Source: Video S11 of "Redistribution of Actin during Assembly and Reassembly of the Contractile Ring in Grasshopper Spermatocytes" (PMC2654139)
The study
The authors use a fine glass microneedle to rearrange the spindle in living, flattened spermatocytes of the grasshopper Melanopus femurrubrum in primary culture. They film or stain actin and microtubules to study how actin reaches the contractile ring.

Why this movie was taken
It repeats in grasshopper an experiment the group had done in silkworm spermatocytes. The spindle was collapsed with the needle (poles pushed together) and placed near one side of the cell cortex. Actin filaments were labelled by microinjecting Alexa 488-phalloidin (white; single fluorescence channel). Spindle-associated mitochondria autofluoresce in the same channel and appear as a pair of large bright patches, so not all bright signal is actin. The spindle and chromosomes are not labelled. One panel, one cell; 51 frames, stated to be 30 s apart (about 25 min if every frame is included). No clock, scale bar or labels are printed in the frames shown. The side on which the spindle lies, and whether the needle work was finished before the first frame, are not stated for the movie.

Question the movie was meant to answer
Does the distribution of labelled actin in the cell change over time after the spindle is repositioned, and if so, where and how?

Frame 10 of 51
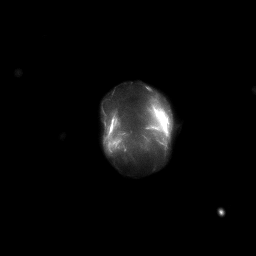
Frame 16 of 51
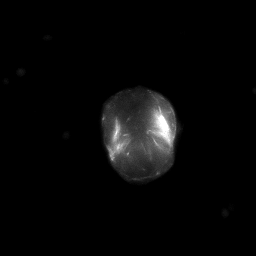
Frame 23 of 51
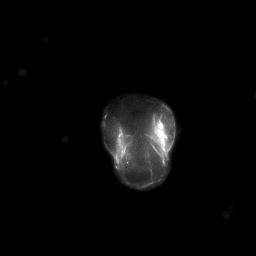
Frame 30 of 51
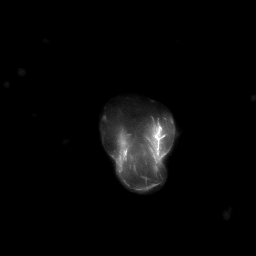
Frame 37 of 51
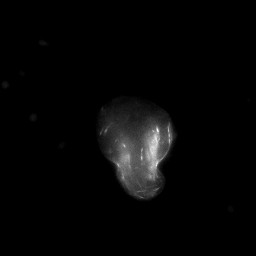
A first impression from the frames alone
One pole is cleared of actin while the opposite pole builds a persistent actin cap. Frames show: the tapered pole starts brighter, the two poles become about level near frame 17, then the small lobe's distal cortex becomes a sharp arc while the large lobe's pole dims. Particles outside the cell look steady through most of this interval, so bleaching or refocusing does not easily give opposite signs. Established: polar cortex is usually depleted of actin in anaphase, and in normal division both poles should be treated alike. Inference: with a collapsed spindle only one pole may receive the clearing signal from chromatin or spindle poles, while the other collects filaments swept by microtubule ends or cortical flow. The cap lies at the far pole, not only at the furrow, so a model of delivery to the ring alone does not fully explain it.

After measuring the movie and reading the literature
Actin leaves spindle side, gathers opposite: already reported
In one grasshopper sperm-forming cell whose division spindle was pushed to one side, labelled actin fades on that side and a bright actin arc forms for about ten minutes at the far end, which is what the authors themselves describe for this movie.

A collapsed spindle had been pushed near one side of this cell, and the question is whether labelled actin shifts away from it. In this one cell it does, and the authors say so.

What could not be tested comes first. Microtubules, chromosomes and cell volume are not imaged, so the cause of the shift is inferred. No other movie repeats the manipulation with labelled actin.

What is seen: from frame 13 to 31 the upper end, later the large lobe, drops from 44 to 24 grey levels while the lower end, later the small lobe, rises from 33 to 53; they cross at frames 17-18. Total signal falls only 16%, so bleaching is not the cause. A thin arc appears at the far edge from about frame 15; its contrast against nearby cytoplasm goes from 0.67 to 1.74 at frame 29 while edge sharpness stays constant. In two of two unmanipulated divisions measured the poles do not change in opposite directions.

Several measurements narrow the first reading. The arc is not persistent: contrast exceeds 1.1 for about ten minutes and is about 1 or less from frame 41. The lower pole was at first partly out of focus. The upper pole dims alike at rim and interior while its edge blurs, so thinning or focus may explain much of that loss. The lower lobe shrinks, and its summed signal gains less than the upper end loses.

The authors mark the spindle at the upper pole in Figure 8A and state that actin clears there and flows to the opposite cortex. My tracking supports this on one side only. Corrected for cell drift, 5 of 7 upper tracks on the right move away from the spindle side, but only 4 of 13 on the left do, and 3 of 13 move back. The tracker recovered 29 of 30 synthetic spots at known speeds, so the weak left side is not just blindness. The arc shows no ordered spread from flanks to centre, though early onset at the right flank leaves delivery from there possible. Flow remains the likeliest main cause, about 0.6; local assembly or retention may contribute.

The reader's idea that only one pole receives the clearing signal is plausible but untested here, and not new in principle: HeLa cells with astral microtubules at one pole retain cortical gamma-actin at the other (PMC8065111). The main finding is in the source paper. What remains is detail from one cell, so interest is low.

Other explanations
1. Assembly or retention of actin at the far cortex because the clearing signal does not reach it (the reader's idea): fits weak left-side flow and broad arc onset; no direct evidence, and phalloidin stabilises filaments. About 0.4 as a contributor. 2. Focus, thickness and compaction: fits upper dimming (rim and interior fall alike, edge blurs) and part of the lower mean rise (area -18%); does not fit the arc, whose contrast rises 2.6-fold at constant sharpness. About 0.8 as contributor, 0.1 as whole effect; untested by volume dye. 3. Mitochondrial haze: patches move toward the lower lobe and raise its cytoplasm (43 to 61 below the rim); cannot make a thin rim line. 4. Uniform bleaching alone: excluded by opposite signs. 5. Relaxation after needle work: pointed upper tip rounds and the cell slides fast in frames 1-12; about 0.3 as contributor to early dimming.

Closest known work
Nearest: PMC2654139 (source, opened): same cell, same two-sided change, explained as cortical flow. PMC8065111 (opened in passages): HeLa cells with astral microtubules at one pole keep more cortical gamma-actin at the pole lacking them; same one-sided principle, but by lost DIAPH1-driven assembly rather than flow. PMC8490981 (opened in passages): Aurora B-dependent actin loss at both opposing poles, independent of the ring; no off-centre spindle in the passages found. PMC7401816 (abstract only): astral, dynein-based removal of polar myosin II in C. elegans. Silkworm precedent (source's ref. 17): not read; PMC2528050, an id I recalled from memory and did not verify, was not in the open collection. What is left as new: only measurement detail in one cell (arc lasts about ten minutes; tracked movement mainly on one side).

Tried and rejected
Uniform bleaching as sole cause (opposite signs). A refocus step as cause of the arc (edge sharpness constant). A persistent cap (contrast about 1 by frame 41). Simple conservation between poles (sums do not balance; mitochondria contaminate the middle). First synthetic control for tracking failed because inserted spots overlapped; repeated one spot at a time it worked. Template texture flow gave the same right/left difference but partly follows the edge, so discrete tracks are preferred. Contour kymograph after frame 31 not used: its anchor jumps.

